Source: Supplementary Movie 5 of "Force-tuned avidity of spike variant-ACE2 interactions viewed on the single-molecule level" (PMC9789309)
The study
The authors combine high-speed atomic force microscopy (AFM), single-molecule force spectroscopy and molecular dynamics simulations to study the SARS-CoV-2 Spike trimer, its variants and their binding to the receptor ACE2.

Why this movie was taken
It belongs to the basic description of isolated Spike without ACE2. The text cites it for the "downwards" orientation: stalk perpendicular to the mica and not visible, the three receptor-binding domains (RBDs) touching the surface. The protein is the purified, prefusion-stabilised soluble ectodomain of the Wuhan-1 reference strain, in buffer. There are no cells and no fluorescent label: the AFM tip scans the surface, and brighter colour presumably means greater height. Left: AFM image. Right: the same image with manually tracked positions and their accumulating paths in red, green and blue; these are presumably the three RBDs (the movie has no colour key). Frames are 154 ms apart; the clock runs 0 to 47.124 s. Scale bar 20 nm. Horizontal streaks can be scanning artefacts.

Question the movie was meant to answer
Do the RBDs of a single Spike trimer change position over time, and if so how far, how fast and along what paths?

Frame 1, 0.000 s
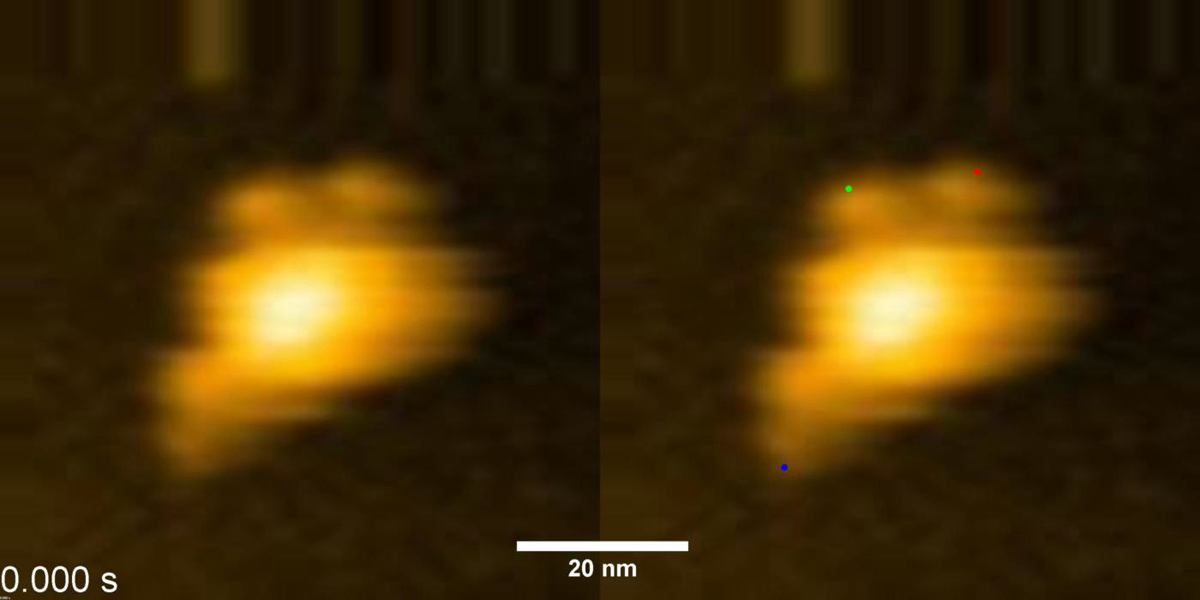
A single SARS-CoV-2 Spike trimer lies on mica in buffer, with thermal motion free to rearrange its flexible parts. Each of its three protomers carries an S1 subunit, which includes an N-terminal domain and a receptor-binding domain (RBD), above the S2 fusion machinery that forms the core and stalk. Structural work shows that RBDs hinge between "down", where the ACE2-binding surface is largely hidden, and "up", where it is exposed, without any energy source. The stabilising mutations block the refolding of S2 but leave this hinge mobile. Here the trimer is inverted, so the RBDs meet the mica and the stalk stands out of view.

At the start the trimer is splayed and asymmetric. A tall central mass, probably the S2 core with the rest of S1, gives off two low lobes side by side and a third on the opposite side. The tracked points, presumably the RBDs, are about 15 nm apart for the neighbouring pair and 33 to 41 nm from the third. That is wide for a roughly 15 nm head, so tip broadening, surface adhesion or loosened S1 may contribute. One frame cannot reveal motion; tracking will test whether each RBD moves independently or the whole molecule drifts.

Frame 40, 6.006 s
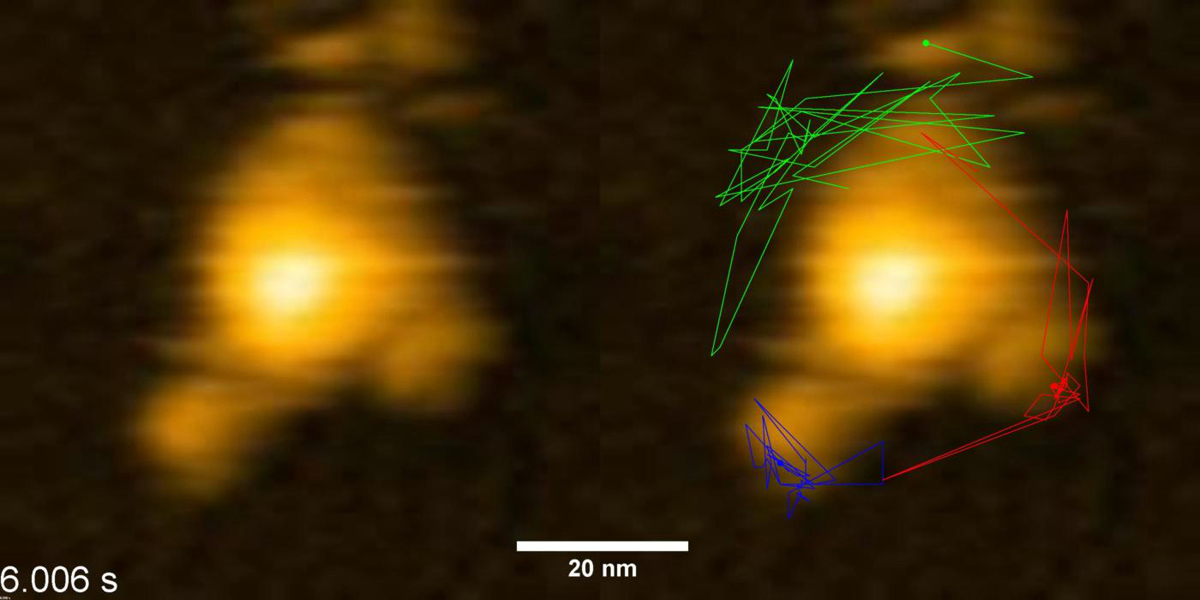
The trimer's three RBDs move independently around a nearly stationary core: the central peak shifts only a few nanometres, so whole-molecule drift cannot explain the tracks. One neighbour of the starting pair swings about 27 nm around the core, and by about 3 s it settles within a few nanometres, probably held by contacts with the mica. The opposite RBD mostly stays near its starting place; between 2 and 3 s these two tracks briefly converge. The remaining RBD keeps sweeping an arc, with some steps near 30 nm per frame, so its path is undersampled.

Such thermally driven travel exceeds the few-nanometre up-down hinge I emphasised earlier, making wider S1 swinging or splaying on the surface more likely. Manual tracks could also swap lobes. The mobile RBD's latest position lies in streaky material beyond the head; similar streaks at 4.9 s were away from its tracked position, so this may be another particle.

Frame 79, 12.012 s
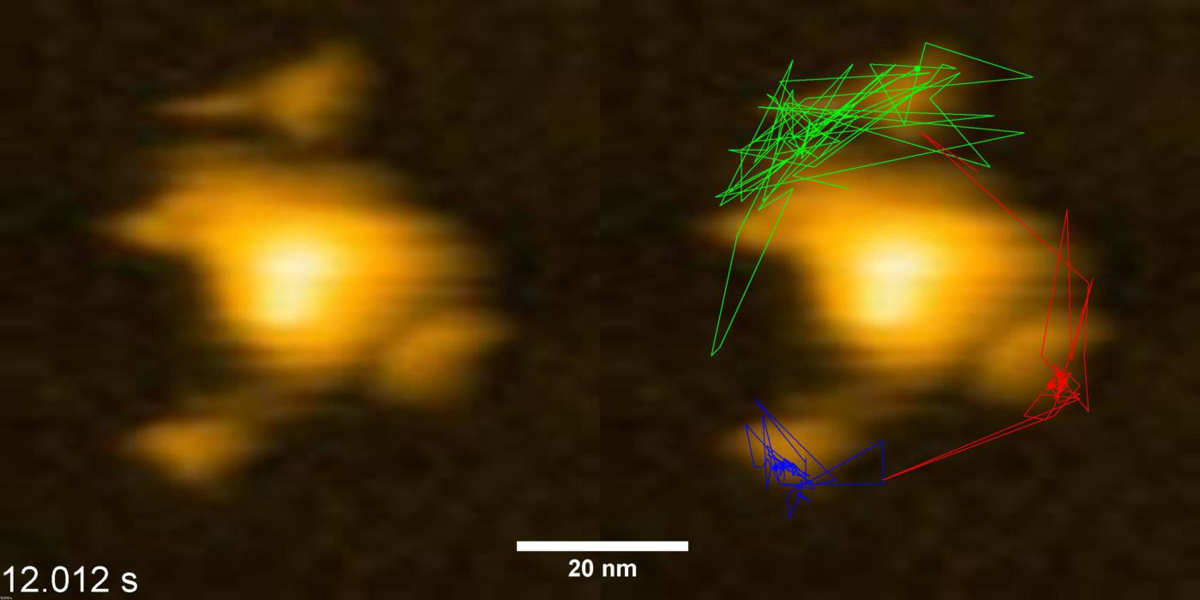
The trimer now has two RBDs that are effectively anchored and one that stays mobile. The two anchored domains move only 2-3 nm in 6 s, which strengthens the idea that mica contacts hold them. The third still moves back and forth, but mostly over a band about 25 nm long between the head's flank and a small distal lobe. That confinement fits a tethered domain moving thermally between weak surface contacts, not free diffusion.

The distal lobe stays in nearly the same place almost throughout, about 23 nm from the core and about as far out as one anchored RBD. In most frames the mobile RBD is tracked more than 10 nm away from it, on a second protrusion nearer the head, so the trimer usually shows four outer features rather than three. The distal lobe is therefore better explained as a further S1 part, perhaps an N-terminal domain, than as a place the mobile RBD merely visits, and some large tracked jumps may be switches between the two features. Protein appears to bridge it to the head at 7.1, 8.0 and 11.1 s, which makes the separate-particle reading less likely, but the gaps at 10.3-10.6 and 12.0 s keep it open.

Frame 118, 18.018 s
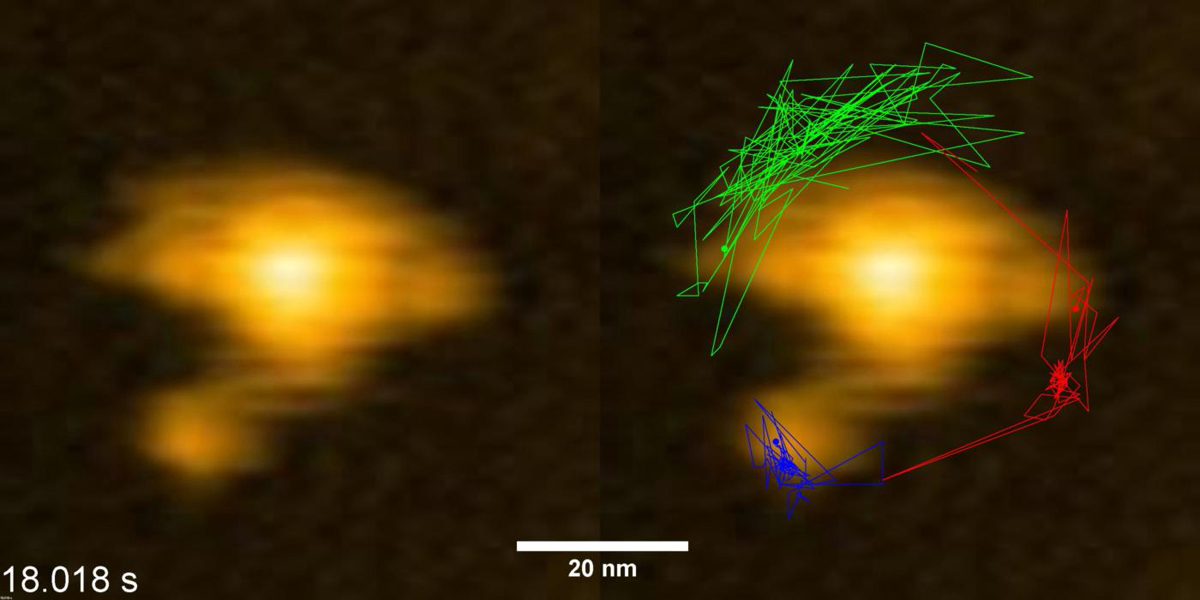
The trimer's mobile RBD keeps switching sites, and one of the two anchored RBDs now breaks loose. That domain holds its place through 16.9 s. At 17.1 s its lobe stretches outward and its track jumps about 10 nm to some 28 nm from the core; it comes most of the way back at 17.2 s, and from 17.4 s it stays about 9 nm from its old site, merging with the head's side at 22-24 nm from the core. It has therefore swung around the core rather than folded inward, which suggests that its mica contact is reversible. A thermal kick or the tip could have broken it, and so could the unattached material that passes close by at 16.3-17.2 s. The third RBD makes one 6-7 nm excursion at 16.5 s, returns within one frame, and remains held.

The mobile RBD extends its arc further along the flank, up to about 27 nm from the core, as expected for a domain on a tether of limited length. The distal lobe disappears after 12.5 s apart from brief returns, joined to the head at 12.9 and 16.9 s. While it is away, the flank carries an arm with two bumps, clearest at 14.5-15.9 s. Because the lobe earlier persisted beside the mobile RBD, a fourth S1 domain that has swung to the flank fits at least as well as one RBD alternating between two sites, though a moving RBD could also be caught twice in a scan.

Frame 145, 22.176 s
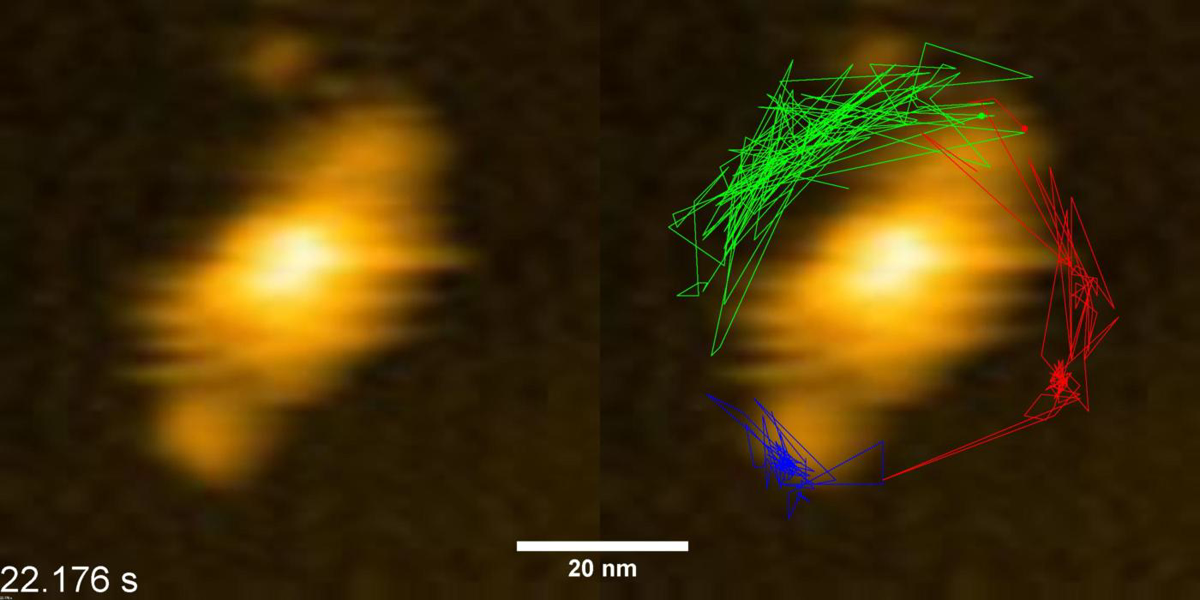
The trimer now has one anchored RBD and two swinging on tethers. The RBD that broke loose no longer holds for long: its lobe stands off the upper flank at 18.8 s, swings back near its old anchor at 18.9 s and out again at 19.1 s, then lingers at the side from 19.6 to 20.6 s and from 20.9 to 21.6 s, moving only 1-3 nm, before it swings to the upper flank once more by 21.7 s. It ends about 22 nm from its 18.0 s position but still 20-23 nm from a core that shifts only 1-2 nm. Return trips at nearly constant radius, broken by rests of up to a second, suggest thermal wandering on a tether with weak contacts rather than directed movement.

The originally mobile RBD covers about 130° around the core between 20.0 and 22.2 s, most of it in one last step of about 30 nm, and the two tracks finish about 5 nm apart, roughly one RBD width, in one merged lobe. They may touch, or one RBD may be counted twice. The third makes one tracked excursion of roughly 12 nm at 20.5 s and returns, so its contact is probably stronger.

At 21.3-21.9 s a detached patch coexists with all three lobes, so a fourth feature is again present near the earlier distal site; another S1 part or a separate particle would both fit.

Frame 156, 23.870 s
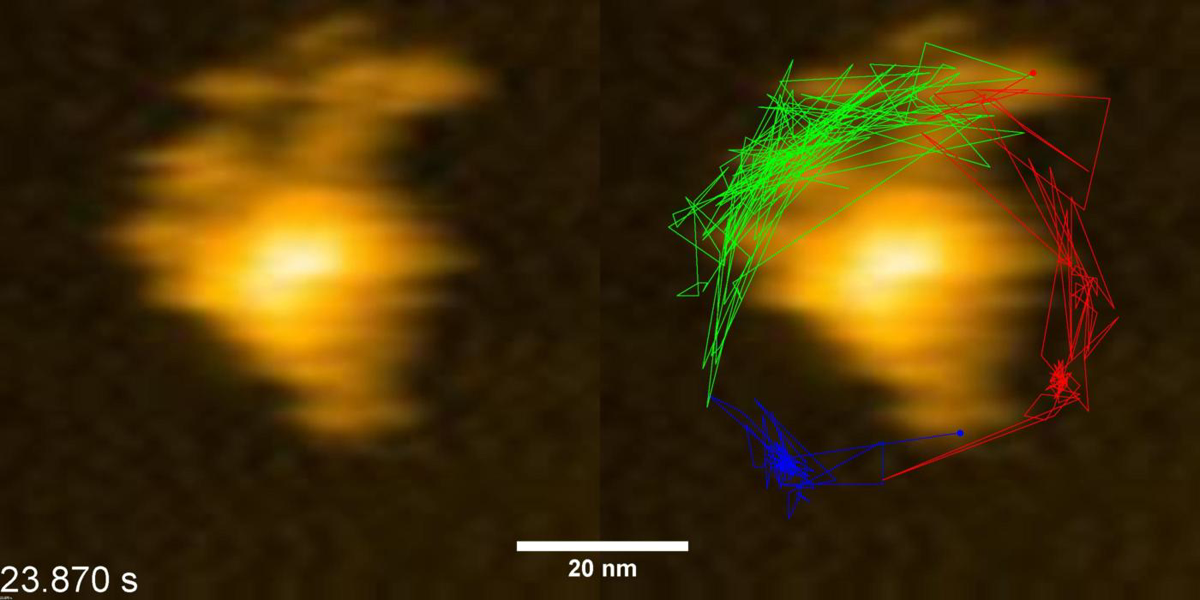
The last held RBD now breaks free, so none of the three domains is permanently anchored. It keeps its lobe through 23.7 s, but by 23.9 s that site is empty and a lobe lies about 21 nm away, still 22 nm from a core that has barely shifted. The domain swings some 50° around the core, while the RBD on the opposite side moves only about 7 nm and the originally mobile RBD swings about 26 nm the other way round. It therefore probably moved alone rather than with a rotation of the whole trimer. Its roughly 20 s hold, interrupted only briefly, probably reflects a reversible mica contact, broken by thermal motion or the tip.

Before this, the originally mobile RBD is back on the flank by 22.3 s. It then alternates: it stands beside the held RBD at 22.8 s, is on the flank again at 22.9 s, and returns beside its neighbour at 23.1 and 23.7 s. Three separate lobes from 22.5 s argue against lasting double counting after the earlier merger. A distal patch coexists with all three at 22.5-23.3 s, so it is more likely another S1 part or a separate particle than the mobile RBD.

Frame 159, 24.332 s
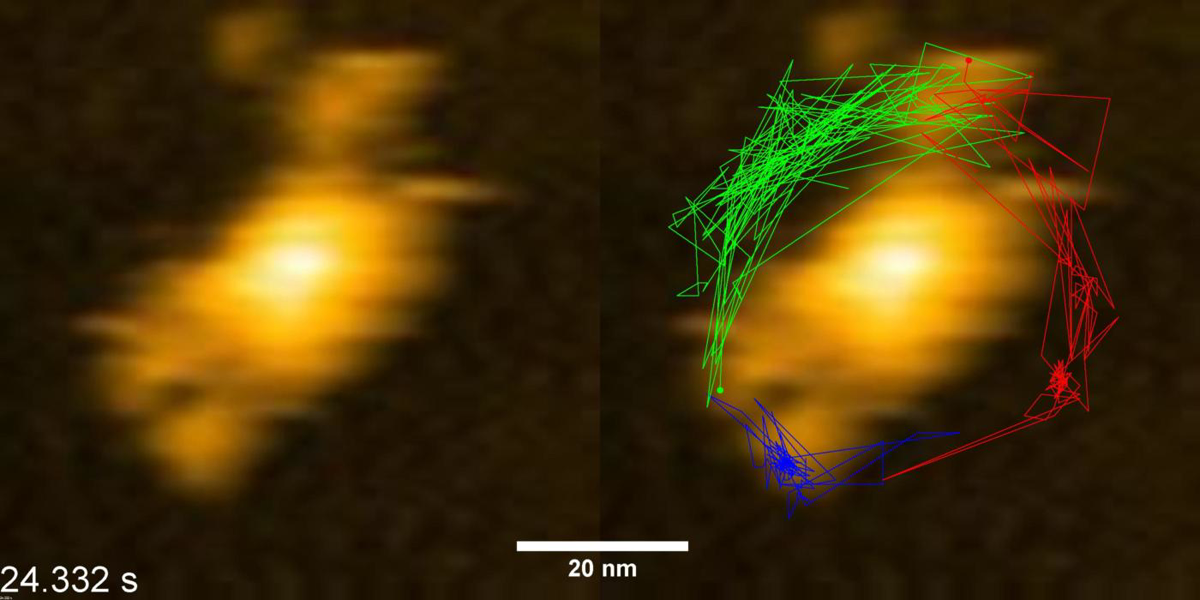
The trimer's newly freed RBD goes back to its old site, so its release was a brief excursion. It stays near its swung-out position at 24.0 s, covers about 16 nm by 24.2 s, and by 24.3 s its lobe lies within 1-2 nm of where it sat for some 20 s. The originally mobile RBD still forms its own lobe on the flank at 24.2 s, which argues against a swap of tracks. Return to one spot suggests a preferred resting site, probably a good mica contact, a favoured tether geometry or both; whether it holds again is not yet known.

Between 24.2 and 24.3 s, the originally mobile RBD swings down beside it, ending about 24 nm from its 24.0 s place and roughly 12 nm from its neighbour. The third RBD fluctuates by up to 9 nm on the opposite side, and the core by about 3 nm, so domains still move separately. The detached distal patch again coexists with all three lobes.

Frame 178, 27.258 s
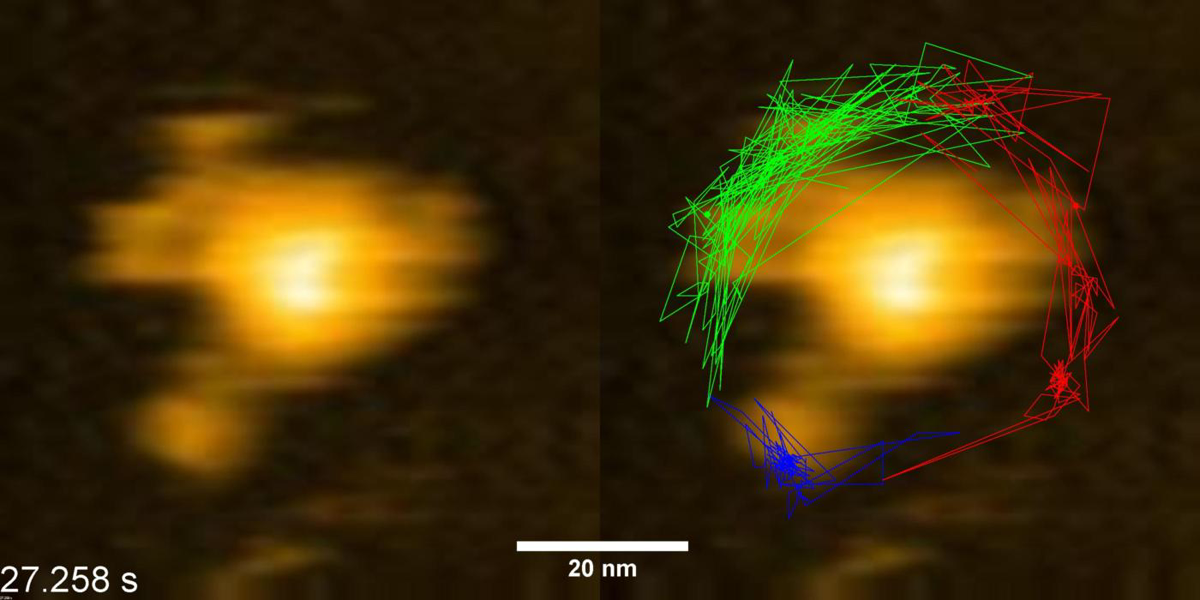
The trimer's briefly freed RBD holds again: its lobe stays within about 3 nm of its old site from 24.8 to 27.3 s while the other two swing. Re-holding at one place strengthens the case for a preferred resting site and reversible contact with the mica, rather than a bond broken for good.

The originally mobile RBD leaves its neighbour and rocks back and forth along the flank, ending about 20 nm away. The RBD that broke loose at 17 s lingers opposite the held domain until 26.9 s, mostly within a few nanometres, then by 27.3 s stands some 17 nm around the head, still about 20 nm short of its former anchor. Both end 22-24 nm from a core that shifts under 2 nm, so tethered swinging still fits.

Extra lobes at 26.3 and 27.3 s leave four features around the core: probably another S1 part, or one RBD caught twice in a scan, so individual track assignments remain uncertain.

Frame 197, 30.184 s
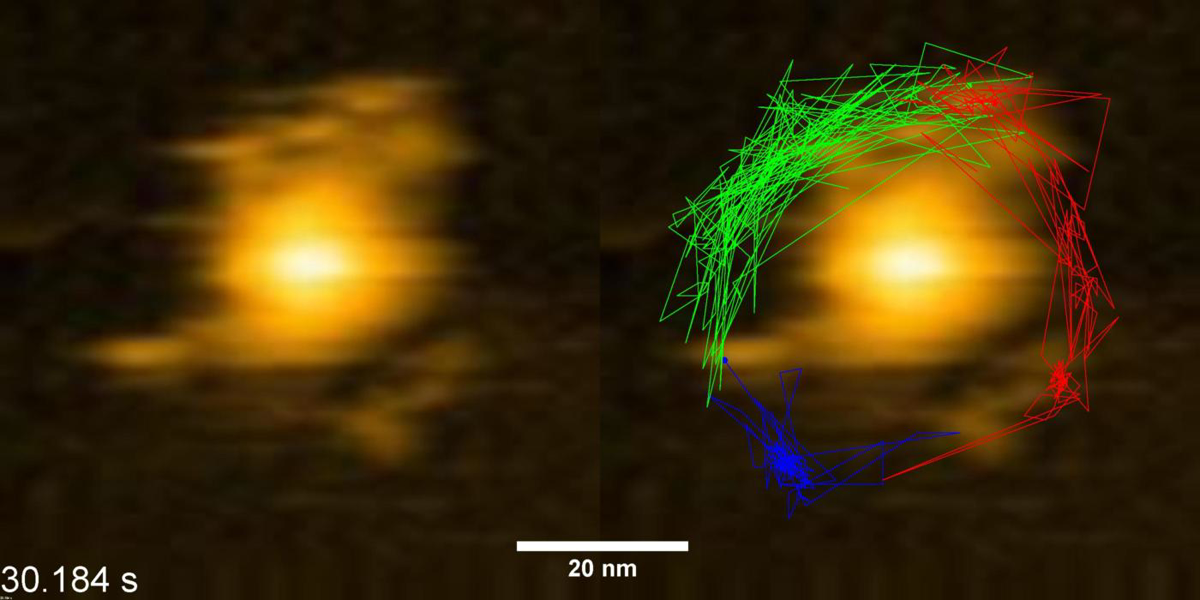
The trimer's most strongly held RBD lets go twice more, so its favoured site binds it reversibly and for variable times. Its lobe is in place at 28.2 s, but at 28.5-28.6 s the site is empty and its track lies about 11 nm away, drawn in to roughly 16-19 nm from the core. A lobe is back at the site by 28.8 s, after only about 0.3 s. At 30.2 s the domain lies some 14 nm around the head at about 24 nm radius. There it shows only as a thin sliver, so it probably moved during the scan. The second release repeats the outward swing, while the first suggests that its tether can also fold inward.

The RBD that broke loose at 17 s stays at the head's side until about 29.0 s, then returns to the region opposite, where it had lingered before, hinting at another weakly favoured site. The originally mobile RBD stays mostly around its flank, with brief tracked swings over the top of the head. At 30.2 s its track jumps about 31 nm to within a few nanometres of the other RBD, in one merged mass, so one lobe may be counted twice there.

An extra patch recurs near the former anchor, 20-23 nm from the core. That tether-like distance favours an attached S1 part, perhaps an N-terminal domain, though a mistracked RBD remains possible.

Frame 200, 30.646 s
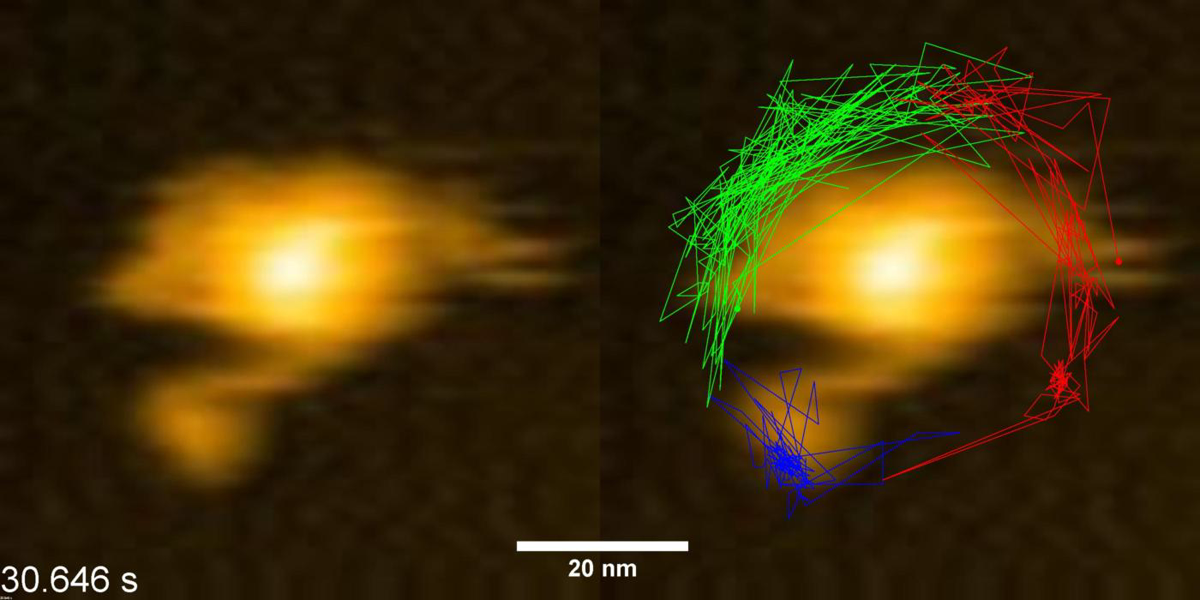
The trimer's most strongly held RBD comes back to its favoured site, this time by way of an inward detour. From its swung-out position it passes about 20 nm from the core at 30.3 s, then draws in to roughly 16 nm at 30.5 s, where it no longer shows as a separate lobe. By 30.6 s a distinct lobe lies within about 2 nm of the old site, joined to the head by a thin bridge. The visible bridge and the variable radius support a flexible tether that folds as well as swings; whether the contact holds again is not yet known.

The RBD that broke loose at 17 s reaches out to about 25-29 nm at 30.5 s, then swings some 19 nm toward its former anchor, stopping about 16 nm short. It looks streaky there, so it was probably still moving during the scan. The originally mobile RBD is back on the opposite flank at 30.3 s and moves about 12 nm down it by 30.6 s.

The extra patch lies near the vacant anchor at 30.3 s beside all three lobes, then is gone, so its identity stays open.

